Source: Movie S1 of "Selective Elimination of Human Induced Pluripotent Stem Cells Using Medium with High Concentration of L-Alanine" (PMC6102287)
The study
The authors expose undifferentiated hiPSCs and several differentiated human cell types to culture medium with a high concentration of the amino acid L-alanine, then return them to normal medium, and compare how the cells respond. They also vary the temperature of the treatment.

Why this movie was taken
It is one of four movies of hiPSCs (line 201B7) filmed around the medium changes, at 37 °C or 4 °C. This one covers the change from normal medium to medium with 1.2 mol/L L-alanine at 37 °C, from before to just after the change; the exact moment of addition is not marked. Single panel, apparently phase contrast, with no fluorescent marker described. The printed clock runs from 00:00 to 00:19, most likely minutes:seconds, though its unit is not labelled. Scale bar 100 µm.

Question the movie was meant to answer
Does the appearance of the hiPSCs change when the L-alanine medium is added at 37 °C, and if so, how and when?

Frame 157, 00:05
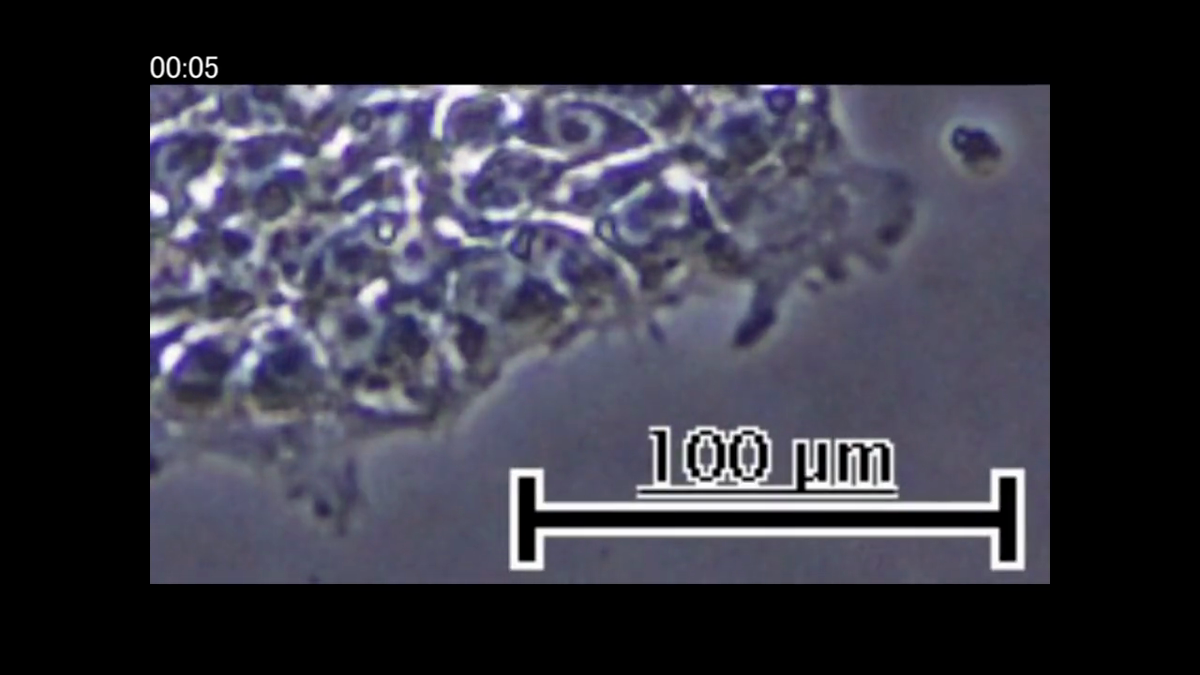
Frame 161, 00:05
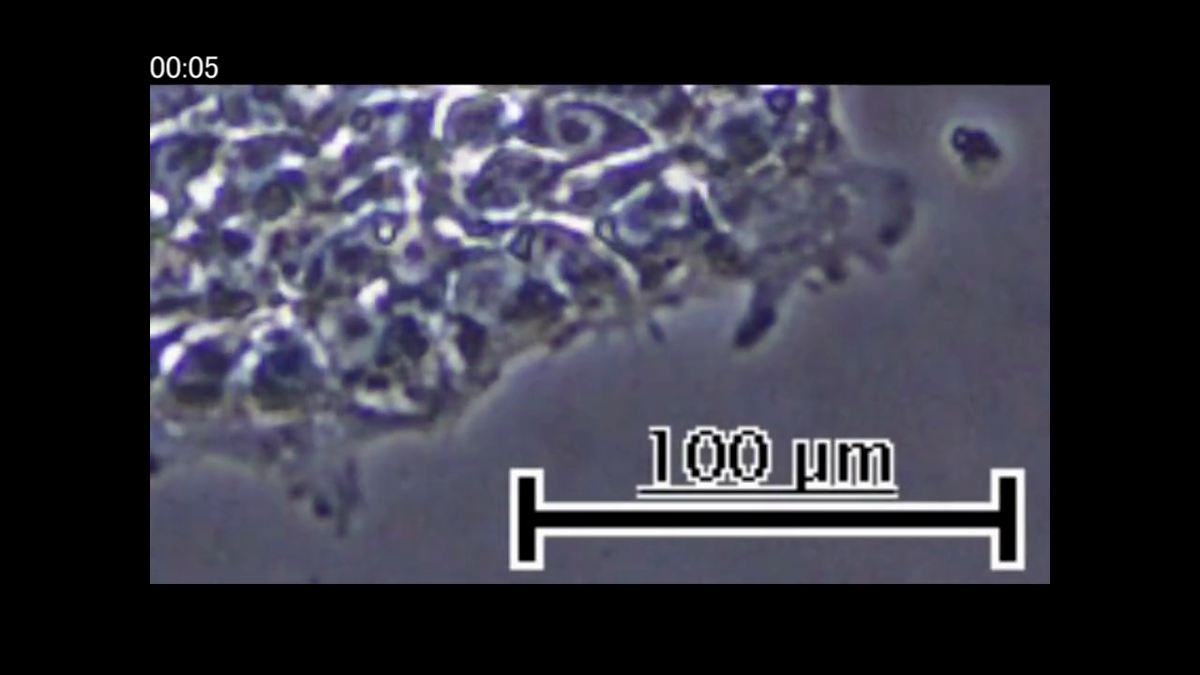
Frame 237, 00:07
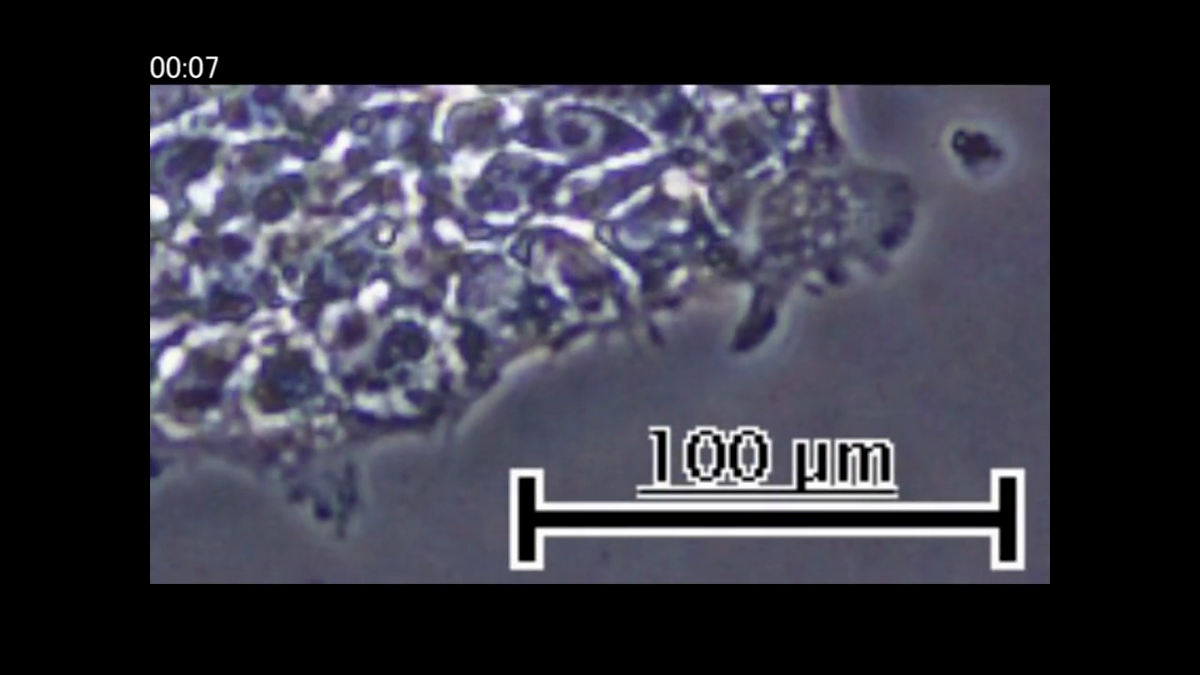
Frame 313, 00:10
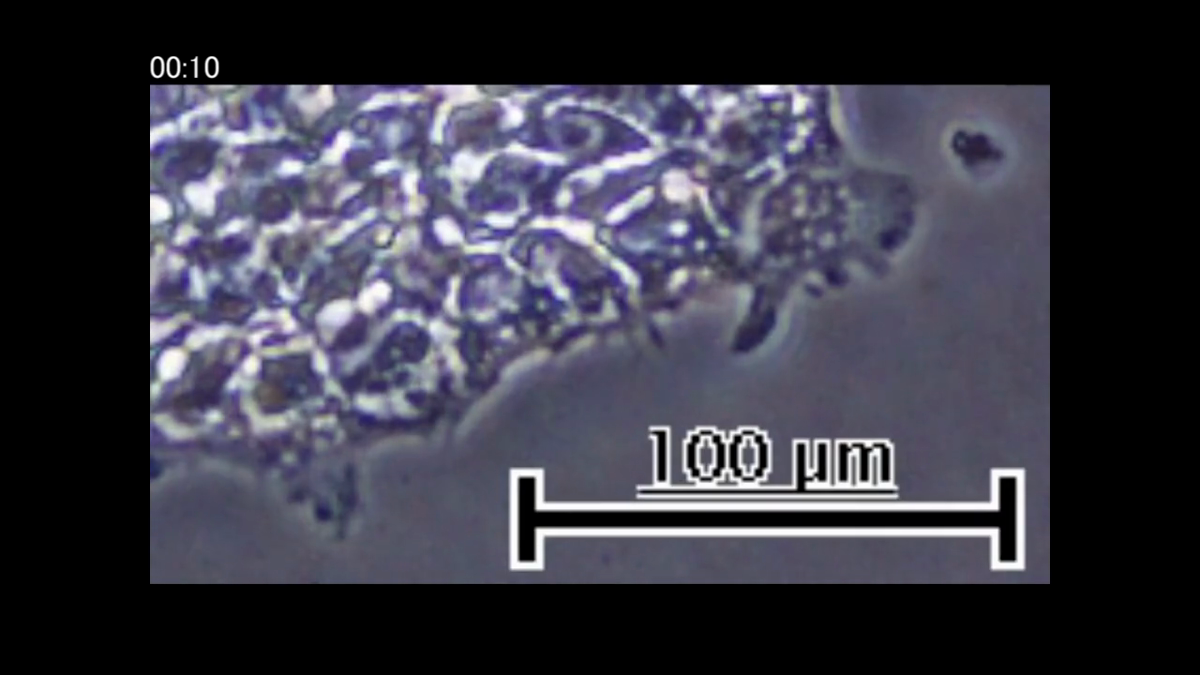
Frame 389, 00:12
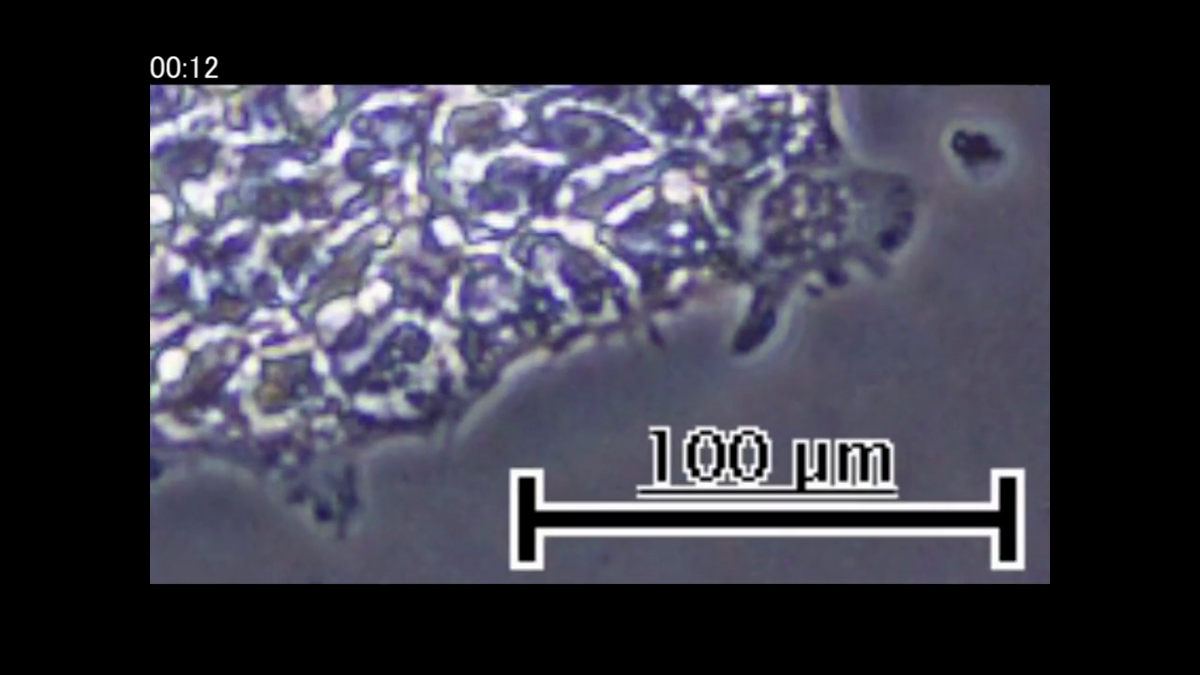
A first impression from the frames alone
The lamellar beads are bright, so they are probably dimples or fluid vacuoles rather than membrane draped over organelles. The sheet is darker than bare substrate at rest. From about frame 157 it fills with rounded bright spots, distinct by frame 240, that stay in place to the end. In positive phase contrast, organelles standing proud of a thinning sheet should usually look darker. Bright spots in a dark sheet suggest locally lower optical path, such as vacuoles, inward membrane pits or places where the sheet thins between pinned points, unless they are highly refractile droplets. This weakens the organelle explanation in the notes. The spots look similar in size and are spread fairly evenly, as expected if a cytoskeletal or adhesion mesh sets where the sheet collapses. The cause is inference; the pattern is seen.

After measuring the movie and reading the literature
Shrinking stem cells fill with reversible bright dots
In two tracked human stem cells, one at 37 °C and one at 4 °C, bright dots about two micrometres wide appeared within seconds of adding very concentrated alanine medium, and in the 4 °C cell they faded when normal medium returned; they may be the fluid-filled membrane dimples known from other osmotically shrunken cells, but phase contrast cannot prove it.

What cannot be tested comes first: no movie signs the optical path of the spots or places them at the glass, at the top or inside the cell. Their identity is inference.

The spots are real. They formed in 2 of 2 tracked cells, one in each alanine-addition movie. In S1 (37 °C) 16 spots rise from 1.15 to 1.51 times bare substrate while the mesh falls from 1.13 to 0.87. These points were picked from late frames, but the selection-free contrast also rises, from 5.4 to 13.1, while the distal lamella of the same cell does not. Two details of the first reading fail: the proximal sheet is not darker than substrate at rest (94.1 against 86.7), and even spacing is not significant (P=0.33 and 0.09).

At 4 °C the border cell forms a clearer cluster, 1.13 to 2.07. S4 opens with the same arrangement (correlation 0.89, next best 0.38) after a stated 2 h that was not filmed. After normal medium its 8 spots fade from 2.16 to 1.15, though a residual pattern correlation of 0.47 remains. This is one field. At 37 °C, S2 starts with only a few faint spots (by eye).

Brightness alone does not show low optical path: 2 of 2 dense edge blobs in S3 turn from dark to bright-cored. In S1, 8 of 16 spots dip slightly before rising, and rest patterns weakly predict late ones (0.30 in S1, 0.52 in S3). Dense objects or pre-existing vesicles are therefore not excluded.

My best reading, about 55%, is low-path cavities, most likely (45%) the known vacuole-like dilations: raised osmolarity passively makes about 2 µm water-filled ventral invaginations in adherent cells, and cooling slows their loss (PMC4490354). Formation in the cold, within seconds, fits. Against it, that paper finds resorption within about 3 min, and leakage in ATP-depleted cells, so a 2 h life is not predicted. Size agreement depends on the movie bar, which seems to differ about twofold from the figure bar (estimate).

The source text describes only shrinkage and swelling; the spots are visible, unlabelled, in Fig. 4B-ii, vi and vii. What is left as new is narrow: one hiPSC cell keeping its spots through cold treatment and largely losing them on return. A fluid dye, a membrane label with focus series, a mock exchange and cells on permeable gel would decide it.

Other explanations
1. Pre-existing vesicles or endosomes made visible by denser cytoplasm (about 25%). For: rest-late correlations 0.30 (S1) and 0.52 (S3), residual 0.47 at S4 end; fixed arrangement. Against: no discrete spots resolved at rest; shared edges may give part of the correlation; sucrose vacuoles in PMC4149489 took 12 h or more. Not excluded.

2. Dense droplets, condensates or thick cytoplasm with wrapped phase, high optical path (about 15%). For: 2 of 2 edge blobs show this route; 8 of 16 S1 spots dip 0.06-0.12. Against: 9 of 10 S3 tracks dip at most 0.06, the tenth (-0.41) being near the bright cell edge and not counted as a clean spot. Not excluded.

3. Focus or refractive-index change as sole cause (about 4%). Against: growth over hundreds of frames with steady background (84-85) and no rise in the distal lamella. It may modify contrast.

4. Compression, duplicates or drift (about 1%). 103 near-duplicate pairs exist, but the pattern recurs across separately filmed S3 and S4.

'Membrane draped over organelles', which the finding opposes, belongs with rival 1 and is not refuted by brightness.

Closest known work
PMC4490354 (opened): nearest. Same: raised outside osmolarity, adherent cells, about 2 µm invaginations, passive formation, slower loss when cooled, collapse in hypo-osmotic medium; it says VLDs on raised osmolarity have long been described. Differs: 50% hypo- back to iso-osmotic, membrane fluorescence, resorption in about 3 min; here iso- to strongly hyperosmotic alanine, hiPSCs, phase contrast. Left as new: one hiPSC border cell keeping the same spot arrangement across a stated 2 h at 4 °C and fading on return.

PMC4149489 (opened): hyperosmotic vacuoles, but endosomal, 50 mM sucrose, 12 h to 7 days.
PMC7547731 (not opened, search result): spectrin/actin under osmotic change; a lead only.
PMC3075106 (tried, not in the open collection).

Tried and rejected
- Background ROI in checks overlapped the border or scale bar, and the 617 px scale was wrong; redone.
- Unregistered rest-late correlation hit its search limit through drift; redone.
- S4 registration spans a shift of about 20 px with steps over 6 px discarded, so its single-spot traces are less secure; images show the same fading.
- First edge-blob template missed the bright core; redone.
- Even spacing: not significant in either field.
- Spot colour: not diagnostic.
- Nine literature searches found no paper on such spots in hiPSCs; this is not proof of absence.

